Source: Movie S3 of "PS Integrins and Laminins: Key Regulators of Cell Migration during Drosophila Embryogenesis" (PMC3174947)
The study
The authors ask what integrins (cell-matrix adhesion receptors) and extracellular matrix components do in the migration of caudal visceral mesoderm (CVM) cells. These cells, precursors of the longitudinal gut muscles, normally start at the posterior of the embryo and move anteriorly over the visceral mesoderm as clusters on each side.

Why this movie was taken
It is the mutant counterpart of a wild-type movie, made to look at the cells live rather than in fixed embryos. The embryo (label "ßPS-") lacks maternal and zygotic βPS, and so all PS integrins. CVM cells express src-GFP, a membrane-tagged GFP, shown in greyscale (bright = GFP). Single panel, single confocal focal plane, after an opening title card. A white arrowhead is an author annotation. Frame interval, scale, exact stage and orientation are not stated; anterior is left in the paper's figures, but this is not confirmed for the movie.

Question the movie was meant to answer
Do CVM cells without βPS form protrusions or not, and how do their edges, shape and position behave over time?

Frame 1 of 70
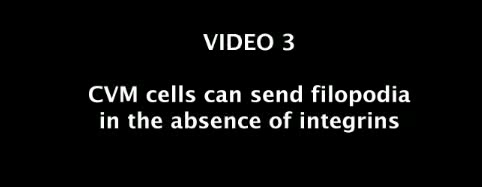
Caudal visceral mesoderm cells are migratory precursors of the longitudinal gut muscles. In normal embryos they leave the posterior end as a cluster on each side and crawl anteriorly over the visceral mesoderm, their substrate. In migrating cells generally, actin polymerisation pushes out filopodia and lamellipodia, while integrins bind extracellular matrix outside and connect through talin to actin inside, so that a protrusion can grip and turn contraction into forward movement. Drosophila PS integrins pair an αPS subunit with βPS. Removing both the maternal and the zygotic βPS therefore leaves the CVM cells, and also the tissue they crawl on, without any PS integrin, so a defect could begin in either.

The experiment separates two steps: making a protrusion, and using it for traction. If integrin signalling is needed to start protrusions, the membrane-tagged src-GFP should outline smooth-edged cells; if integrins mainly provide grip, filopodia should still extend but probably be unstable or move the cells poorly.

No cell is visible yet, only the authors' title card, which states that CVM cells can send filopodia without integrins. That is their conclusion, still to be checked against the cells, and it says nothing about whether those filopodia support migration.

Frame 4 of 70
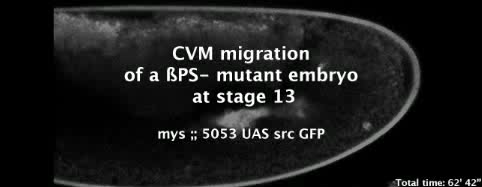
The CVM cells now appear as a coherent src-GFP-bright group inside the embryo, drawn out along its long axis, with a dimmer tail toward the rounded end and an isolated bright spot, possibly a stray cell, nearer that end. If this is the posterior pole, as the layout suggests, the cells have left their starting region without PS integrins, so early migration does not strictly require them. The caption gives stage 13; in normal embryos CVM cells are by then well spread along the midgut, so a compact group this far back would fit delayed migration. One focal plane could, however, miss cells further forward.

The caption also names the lesion, mys (the βPS gene), the 5053 GAL4 driver, and a total time of 62 min 42 s. The granular signal beneath the embryo surface cannot be assigned to CVM. The text partly covers the cells, so neither filopodia nor movement can be judged yet.

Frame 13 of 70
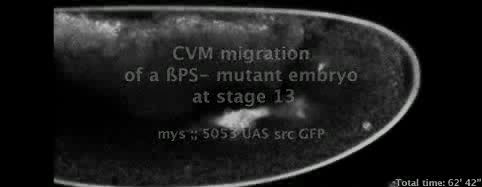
The CVM cells have not moved or changed shape here. The same group keeps its outline and position, and its apparent gain in src-GFP comes from the fading caption, not from new expression. The embryo image looks like one held frame, so this stillness says nothing about whether cells without PS integrins are stalled. Nor is it stated which moment of the recording the held frame shows.

The arrangement is clearer, though. Most of the labelled cells sit in one mass, broad at the end away from the rounded pole and narrowing toward a dimmer patch behind. These cells therefore remain together without βPS, probably through cell-cell adhesion, which PS integrins do not provide directly. The dim patch may be trailing cells or cells partly out of focus. A small bright spot across the embryo could be part of the opposite cluster or a stray cell. No filopodium can be resolved at the mass's blurred front, so protrusion remains untested.

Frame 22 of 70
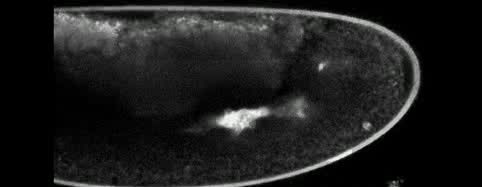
The CVM cells still do not move; the view remains essentially one held image, so it says nothing about stalling. With the caption gone, however, their edges can be read better. The main mass has an irregular border with short points on the flank facing the nearer embryo surface, and a faint, tapering src-GFP extension reaches forward from its front. The previous note could not resolve anything there; this extension was probably already present, hidden by the caption, rather than newly grown.

Its tapered shape suggests that cells without βPS can polarise and reach forward. Judged against the embryo's typical width, though, it is probably tens of micrometres long, more than I would expect of one filopodium. It may be an elongated leading cell or cells slightly out of focus. The mass lies along the edge of a large hazy region, probably yolk and midgut, which would fit cells lying near their normal substrate. Extension and retraction over time are still needed to show active protrusion.

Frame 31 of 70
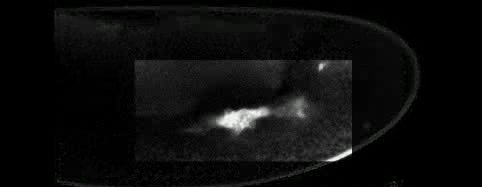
The CVM cells have not changed over this interval. The main mass, its forward taper and the dimmer patch behind keep the same outline and position, so the movie still says nothing about protrusive activity or stalling without βPS. The fading around them comes from the authors masking the still image to single out a region, and is not loss of src-GFP or a tissue change.

The selected region holds the mass, the space ahead of it and the spot across the embryo. It gives a reference arrangement but not a baseline, because the still need not be the first time point. The dim rear patch joins the mass through a narrow, fainter bridge, so it is probably trailing CVM cells still in contact with the group, though cells lying partly out of focus would look similar. If the points on the flank and the forward taper are seen to extend and retract, the cells are protruding actively; if the mass stays put while they do so, grip or traction would be the more likely defect.

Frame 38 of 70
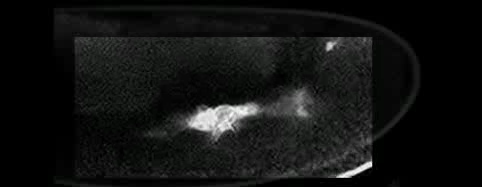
The CVM cells themselves have not moved or reshaped. The authors are enlarging the selected region, and the main mass, forward taper, rear patch and distant spot keep their relative positions, so the apparent forward spread is not migration.

The enlargement adds no reliable anatomy. Curved lines inside the mass and splayed spikes on the flank facing the nearer embryo surface emerge while one unchanging picture is being enlarged, and a similar crisp grain spreads over the unlabelled yolk. They are therefore probably produced by the enlargement, and cannot be read as cell membranes or filopodia. What both the smaller and larger views share is safer: one broad mass, a blunt triangular point and a second corner on the surface-facing flank, a faint bridge to the rear patch, and a diffuse forward taper.

Those shared features fit cells that stay grouped without βPS and have uneven, perhaps protrusive edges. The flank point could be a protrusion, a retraction fibre or a stretched cell corner, and only growth and withdrawal would tell these apart. Whether the cells favour the forward direction cannot be judged from one still.

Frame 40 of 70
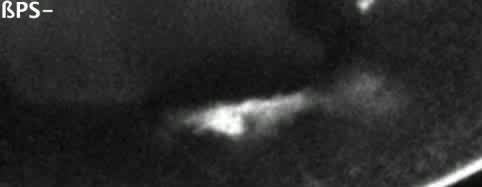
The live sequence seems to begin here, and the CVM group has a different arrangement from the held image, so this is probably another time point or a slightly different focal depth. Because the order and gap between the two are unknown, the difference is not evidence of migration or retraction.

Without βPS, the cells still form an elongated, continuous group. A bright cell or small cell cluster sits near the front on the surface-facing flank, with a dim gap behind it. A strand of src-GFP-bright cells runs back along the opposite flank toward the diffuse rear patch, following a dark band that borders the hazy interior. The band may mark the midgut edge, which would suggest the cells remain aligned along their substrate.

The front ends in a short, diffuse fringe with two small points, one reaching forward and one lower, nearer the embryo surface. They are good candidates for protrusions, though neither is sharp enough to call a filopodium. The large triangular point on the surface-facing flank and the long forward taper of the held image are absent or too faint to see here. This is therefore the better baseline for judging protrusion and net movement.

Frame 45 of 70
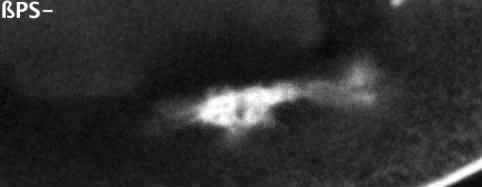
The CVM cells are changing shape without PS integrins, but the group gains no clear ground. The dim gap behind the leading cells narrows progressively as src-GFP-bright membrane fills in around it, and the strand becomes plumper: its bright area grows by about half while its length stays the same. Neighbouring cells may be drawing together through cell-cell adhesion and cortical contraction. The rear patch resolves from a haze into a fork over the same frames, so cells rising into the focal plane probably contribute too. The patch remains linked to the mass, supporting the reading of trailing cells in contact.

The edges are active. At the front, the lower of the two points draws out forward, then blurs into a diffuse fringe. A tapered point emerges from the rear corner of the surface-facing flank and soon becomes shorter and blunter, while a diffuse tuft appears beneath the mass. These fit short-lived, actin-based protrusions, but none is sharp enough to call a filopodium. The front margin of the bright cells ends within a few micrometres of where it began, so reaching forward has brought little advance.

Across the embryo, the bright spot shifts rearward by roughly 15 µm, if the embryo has its usual width, while the embryo's outline stays still. Tissues around the CVM are therefore moving or crossing the focal plane.

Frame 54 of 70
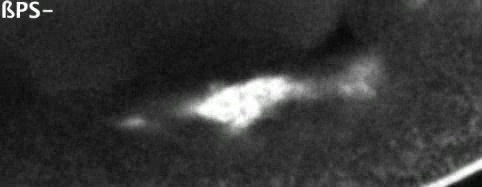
Without βPS, the CVM group reaches forward while its main body stays put. A faint src-GFP streak ahead of the front, about 20 µm long, condenses into a brighter, shorter spindle with pointed ends. Its rear end draws in most, and its bright centre shifts forward by a few micrometres. A dim trail runs from it toward the tapered front of the mass. This is probably a leading cell, or the swollen end of a long process, extending ahead of its neighbours, which supports the earlier idea of an elongated leading cell. A separate cell entering the focal plane would also brighten, so the advance is not secure.

The gap within the mass disappears and the front becomes a forward-pointed wedge. The mass does not shrink as it does so: it keeps its length and grows broader, so tighter packing is not shown. The unlabelled tissue near the embryo surface brightens by about a third over these frames, which points to a change in focal depth or signal level; that could fill the gap as readily as cell-cell adhesion and cortical tension.

The tuft on the surface-facing flank sharpens into a point, then becomes blunter, consistent with continuing actin-driven edge activity. In the trailing patch, the lower lobe flares briefly around frames 49-50 and dims again, but the patch barely advances and stays connected only dimly. Protrusion and polarity therefore appear to persist, whereas moving the whole group forward remains poor, as expected if grip is weak.

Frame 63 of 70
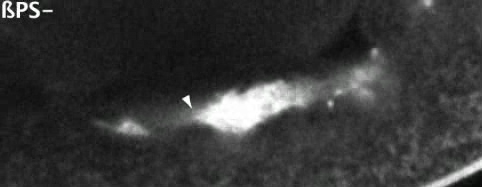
The foremost CVM cell is extending a protrusion without PS integrins, but its body hardly follows. The pointed src-GFP spindle ahead of the mass lengthens into a slim forward process, whose tip advances and then holds, while its bright centre creeps only slightly forward and thickens. This strengthens the leading-cell reading, and the process is the best candidate yet for a filopodium-like extension, probably actin-driven. Some of its brightening may still be focal.

The main mass keeps its front nearly in place. The authors' arrowhead marks its tapered tip, where a faint trail reaches toward the leader but no discrete filopodium resolves. Points on both flanks sharpen and blunt repeatedly, so the edges remain active without net gain. Behind, the bridge to the trailing cells brightens and broadens, suggesting the group closing up or coming into focus. Small bright specks now beside the trailing patch could be membrane fragments or dying cells, but this is uncertain. Protrusion without effective traction fits, though a defective substrate could contribute too.

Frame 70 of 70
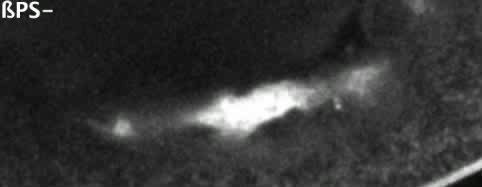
The front of the main CVM group completes a full cycle of extension and withdrawal without βPS. At the arrowhead, the blunt tip draws out into a tapered, slightly hooked process, longest at frame 66, when it comes close to the leading cell. It then shortens from frame 67 onward, leaving a diffuse stub. This is the clearest active protrusion so far, probably driven by actin polymerisation and then pulled back when its tip fails to hold. Its broad base suggests a tapering cell front, perhaps ending in a filopodium. If the live frames span the stated 62 min, the cycle took very roughly 15 min, with the front reaching out by about 12 µm for an embryo of usual width.

The mass behind it does not follow. The leading cell edges slightly forward as its body becomes more compact and its rear point shortens, so some single-cell advance is possible. The trailing patch becomes more compact but gains little ground.

Integrins are therefore not required to build protrusions here; weak grip or stabilisation fits the poor group advance. In the authors' wild-type companion movie, at a slightly earlier stage, the front of the CVM chain advances about 55 µm in 24 min. A defective substrate remains possible as well: PS1 in CVM cells and PS2 in the visceral mesoderm both support this migration, PS2 by helping to deposit Nidogen (PMC10508689), and both are missing here.

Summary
CVM cells normally crawl anteriorly over the visceral mesoderm. Actin pushes their edges out, and integrins are thought to grip matrix so that contraction can pull the cells forward. Here all PS integrins are missing, from the CVM cells and from their substrate. Frames 1-38 are a title and a held, then enlarged, image, so their stillness is not biological; that image matches live frame 47 and is not the start. Frames 40-42 are identical, so behaviour is readable from frame 42. If frames 42-70 span the stated 62 min 42 s, each frame is a little over 2 min.

The labelled cells stay in one region throughout. Over frames 42-54 (about the first 27 min) a gap in the mass disappears and its front becomes a wedge, but the mass grows broader, and surrounding tissue brightens too, so focus may contribute. Its flanks sharpen and blunt. From frames 47-48 a streak ahead of the front condenses into a probable leading cell, which has a slim forward process by frame 63. The mass's front extends until frame 66, then shortens by frame 70. The leader's body creeps forward about 10 µm over the last 40 min (assuming an embryo about 180 µm wide), while the main mass and trailing patch gain little ground.

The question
CVM cells without βPS do form protrusions, and these are dynamic. The best evidence is the slim process ahead of the leading cell (clear from frame 59) and the extension and withdrawal at the arrowhead (frames 63-70). Edges keep changing, the group becomes broader, and its position hardly changes. The movie therefore answers clearly that protrusion persists, but only partly that these are filopodia: most are tapered and blurred, and single filaments seldom resolve. In the authors' wild-type movie, at late stage 12, the front of the CVM chain advances about 55 µm in 24 min, roughly 2 µm per minute, against about 0.3 for this leader and almost none for the mass. Weak traction fits but is not shown: these are single embryos of slightly different stages in one focal plane, and both the CVM and its substrate lack integrins. In other work, PS1 in CVM cells and PS2 in the visceral mesoderm each support this migration (PMC10508689).

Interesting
1. The leading cell edges ahead while its followers stay, joined to them only by a dim src-GFP trail (frames 54-70). It may be a leader restrained by cell contacts, or a cell escaping a stalled group. Confidence is moderate; the trail could be out-of-focus membrane. Three-dimensional imaging with mosaic labelling would show whether they are joined, and cutting the link by laser would test for tension.

2. The mass loses its internal gap without PS integrins (frames 42-47). Cadherin adhesion and cortical myosin could draw the cells together, but the mass broadens instead of shrinking, and nearby CVM cells come into focus over the same frames. Confidence is low. Three-dimensional imaging would show whether the gap truly closes; imaging E- or N-cadherin and myosin, and reducing each in CVM, would then test the cause.

3. Bright specks appear beside the trailing patch (frames 60-70), as its lower lobe fades; one comes first and a second joins it. They could be dying cells, since CVM cells lacking the FGF receptor Heartless die early and are rescued by the caspase inhibitor p35 (PMC3634451), or shed membrane fragments. Confidence is low. A live caspase reporter, and blocking apoptosis with p35, would distinguish these.

